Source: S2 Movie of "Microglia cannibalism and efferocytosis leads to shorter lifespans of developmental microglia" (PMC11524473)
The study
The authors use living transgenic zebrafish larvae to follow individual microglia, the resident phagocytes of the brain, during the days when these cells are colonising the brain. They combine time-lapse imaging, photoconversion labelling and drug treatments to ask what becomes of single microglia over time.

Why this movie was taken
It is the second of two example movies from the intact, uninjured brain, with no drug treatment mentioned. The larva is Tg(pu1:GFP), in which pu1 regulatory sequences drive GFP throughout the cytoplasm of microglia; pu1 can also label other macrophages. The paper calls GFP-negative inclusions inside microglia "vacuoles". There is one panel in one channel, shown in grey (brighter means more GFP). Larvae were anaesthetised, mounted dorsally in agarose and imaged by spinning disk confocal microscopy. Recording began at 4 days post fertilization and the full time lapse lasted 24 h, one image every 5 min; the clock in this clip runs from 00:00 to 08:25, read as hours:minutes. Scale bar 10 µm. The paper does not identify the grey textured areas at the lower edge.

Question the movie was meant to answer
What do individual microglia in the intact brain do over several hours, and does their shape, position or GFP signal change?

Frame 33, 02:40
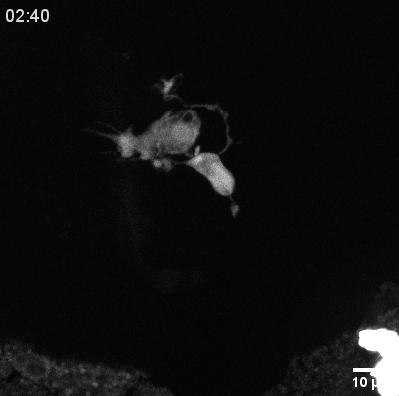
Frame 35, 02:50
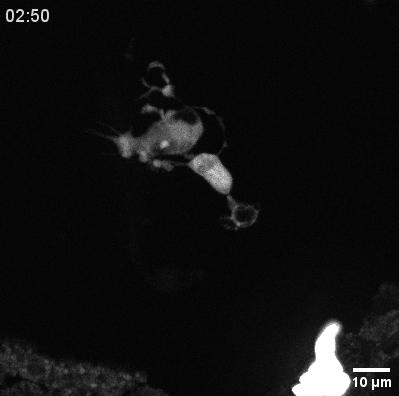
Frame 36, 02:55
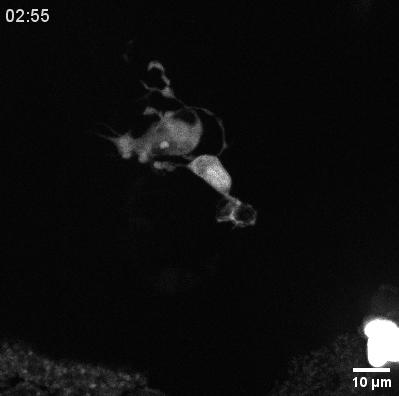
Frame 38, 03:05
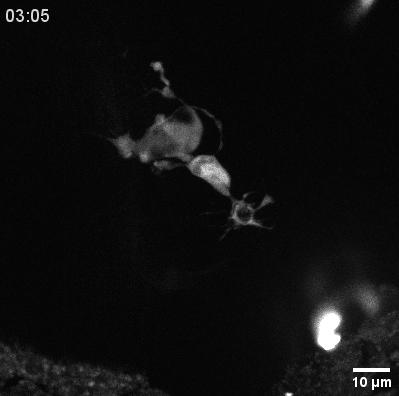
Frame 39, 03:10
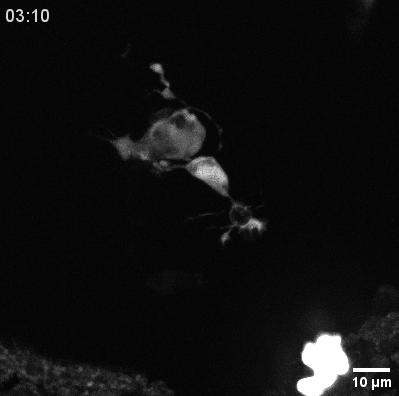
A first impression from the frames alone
A microglia rounds, enlarges and dims, then loses its GFP body within one 5 min interval in uninjured brain. Seen: the far branches are pulled in, and the body grows from about 11 µm (00:00) to about 15 µm across (03:20). Its GFP falls by about a quarter, then about nine tenths of the remainder is gone between 03:20 and 03:25. The touching neighbour stays sharp and equally bright, and the body never returns. Known: apoptotic cells usually shrink and fragment, whereas membrane rupture releases soluble GFP at once. Inference: this fits a swelling, lytic death, which is surprising without injury. No condensed fragments are seen. A fast move out of the imaged depth is the main rival.

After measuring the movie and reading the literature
A young brain immune cell suddenly bursts
In a healthy fish larva, one brain immune cell dims and then loses most of its fluorescent contents within five minutes while its touching neighbour stays bright, which fits the bursting death that the source paper describes and that this movie was published to show.

What cannot be tested comes first: there is no membrane dye, nuclear marker or z-stack, so rupture and necroptosis are inferred, for one cell.

The core observation is real. In a patch of the upper microglia, GFP falls from 45.4 to 3.9 between frames 41 and 42, about 91%, after steps of at most 14%. A lump of the same cell about 15 µm away falls from 53.0 to 17.4 at once. The touching neighbour never falls by more than 11% in a step, and background and texture show no step. Over the whole body circle the fall is only about half, because a crescent remains beside the neighbour. Prior dimming of about a quarter is also real.

The steady enlargement is not shown. Inscribed diameter goes 11.4, 9, 10-11.6 and then about 14 µm in the last three frames, when a vacuole closes and neighbour processes overlap the body. The reader also missed that a rim continuous with the neighbour encloses the emptied space from frame 43, which I read as wrapping of the corpse.

Other movies give mixed support. In S1 a soma falls from 116 to 38 in three steps with no cell touching it and leaves a ghost. In S6, 6 of 9 author-marked deaths lose at least 70% in two steps; one of the six is probably the S1 cell. In S7, 0 of 2 do: both keep their GFP after marking, one as a smooth sphere. In S8, 0 of 3 can be counted, and one bright sphere fades over about 70 min while surrounded by other cells. Abrupt loss is therefore common in S6 but is not the only course in the authors' own examples, and I do not extend it to microglia in general.

The paper reports the event. This file is captioned as microglia death; the text describes process retraction, rounding and bursting in ten cells; Fig 1i scores every death as a burst and Fig 1j plots roundness. Inhibitors, caspase-3 and PSVue favour necroptosis, although Z-VAD also reduced debris. Fig 3 shows clearance by other microglia; Fig 4 adds no burst kinetics. The primer says the same.

Left over are the dimming before the loss, the neighbour's processes crossing the body first, and the marked deaths without abrupt loss. The first two rest on one event. The finding is largely sound, correctly suspected as lytic, and already the headline of its own paper, so I score it low.

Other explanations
(1) The body leaves the imaged depth: about 7%. For: no z data; the neighbour's edge gradient eased slightly at frame 41. Against: soma and left lump vanish together, the touching neighbour shows no step, the cell never returns, dimming precedes the loss. (2) The neighbour engulfs a living or dying cell and destroys its GFP: about 10%. For: neighbour processes touch the body from about frame 30 and cross it in frames 39-41; in S8 a bright sphere fades while surrounded by other cells. Against: that S8 fading takes about 70 min, against 5 min here; the rim is clear only after the loss; S1 shows abrupt loss with no cell touching. (3) Caspase-driven death ending in secondary lysis: this is an upstream route within the lytic 82%, perhaps a fifth of it. For: Z-VAD effect. Against: no fragments here; no caspase-3 or PSVue on somata in the paper. (4) Bleaching, exposure or display change: under 1%.

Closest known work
PMC11524473 (opened): same movie, same event, same interpretation, plus inhibitors. Left over: the roughly 35 min dimming, neighbour processes crossing the body before the loss, and marked deaths in S7-S8 without abrupt loss; none seen in passages read. PMC11527359 (opened, primer): microglia 'shrink up and burst' and are removed by neighbours; no new data. PMC6994697 (abstract only): lytic versus apoptotic dynamics in cultured cells. PMC9205596 (abstract only): neighbours kill living germ cells in fly testis; different cells.

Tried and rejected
Opening-based segmentation merged the body with its tuft and neighbour, so its areas were not used for swelling. Inscribed diameter was not monotonic and is confounded by vacuole and neighbour. The neighbour mask of a check was contaminated by a bright passing cell. In a check the S6 track at (707,717) scored 0.89 but from contaminated signal and was not counted; (450,829) and (607,341) were too dim. In S8, (560,647) scored 0.72 in two steps, but its marker lies over moving neighbouring cells, and (320,786) was too dim; neither was counted. Automatic circle-to-square detection in S6 was unreliable. Template matching failed to place S2 in S6-S8.

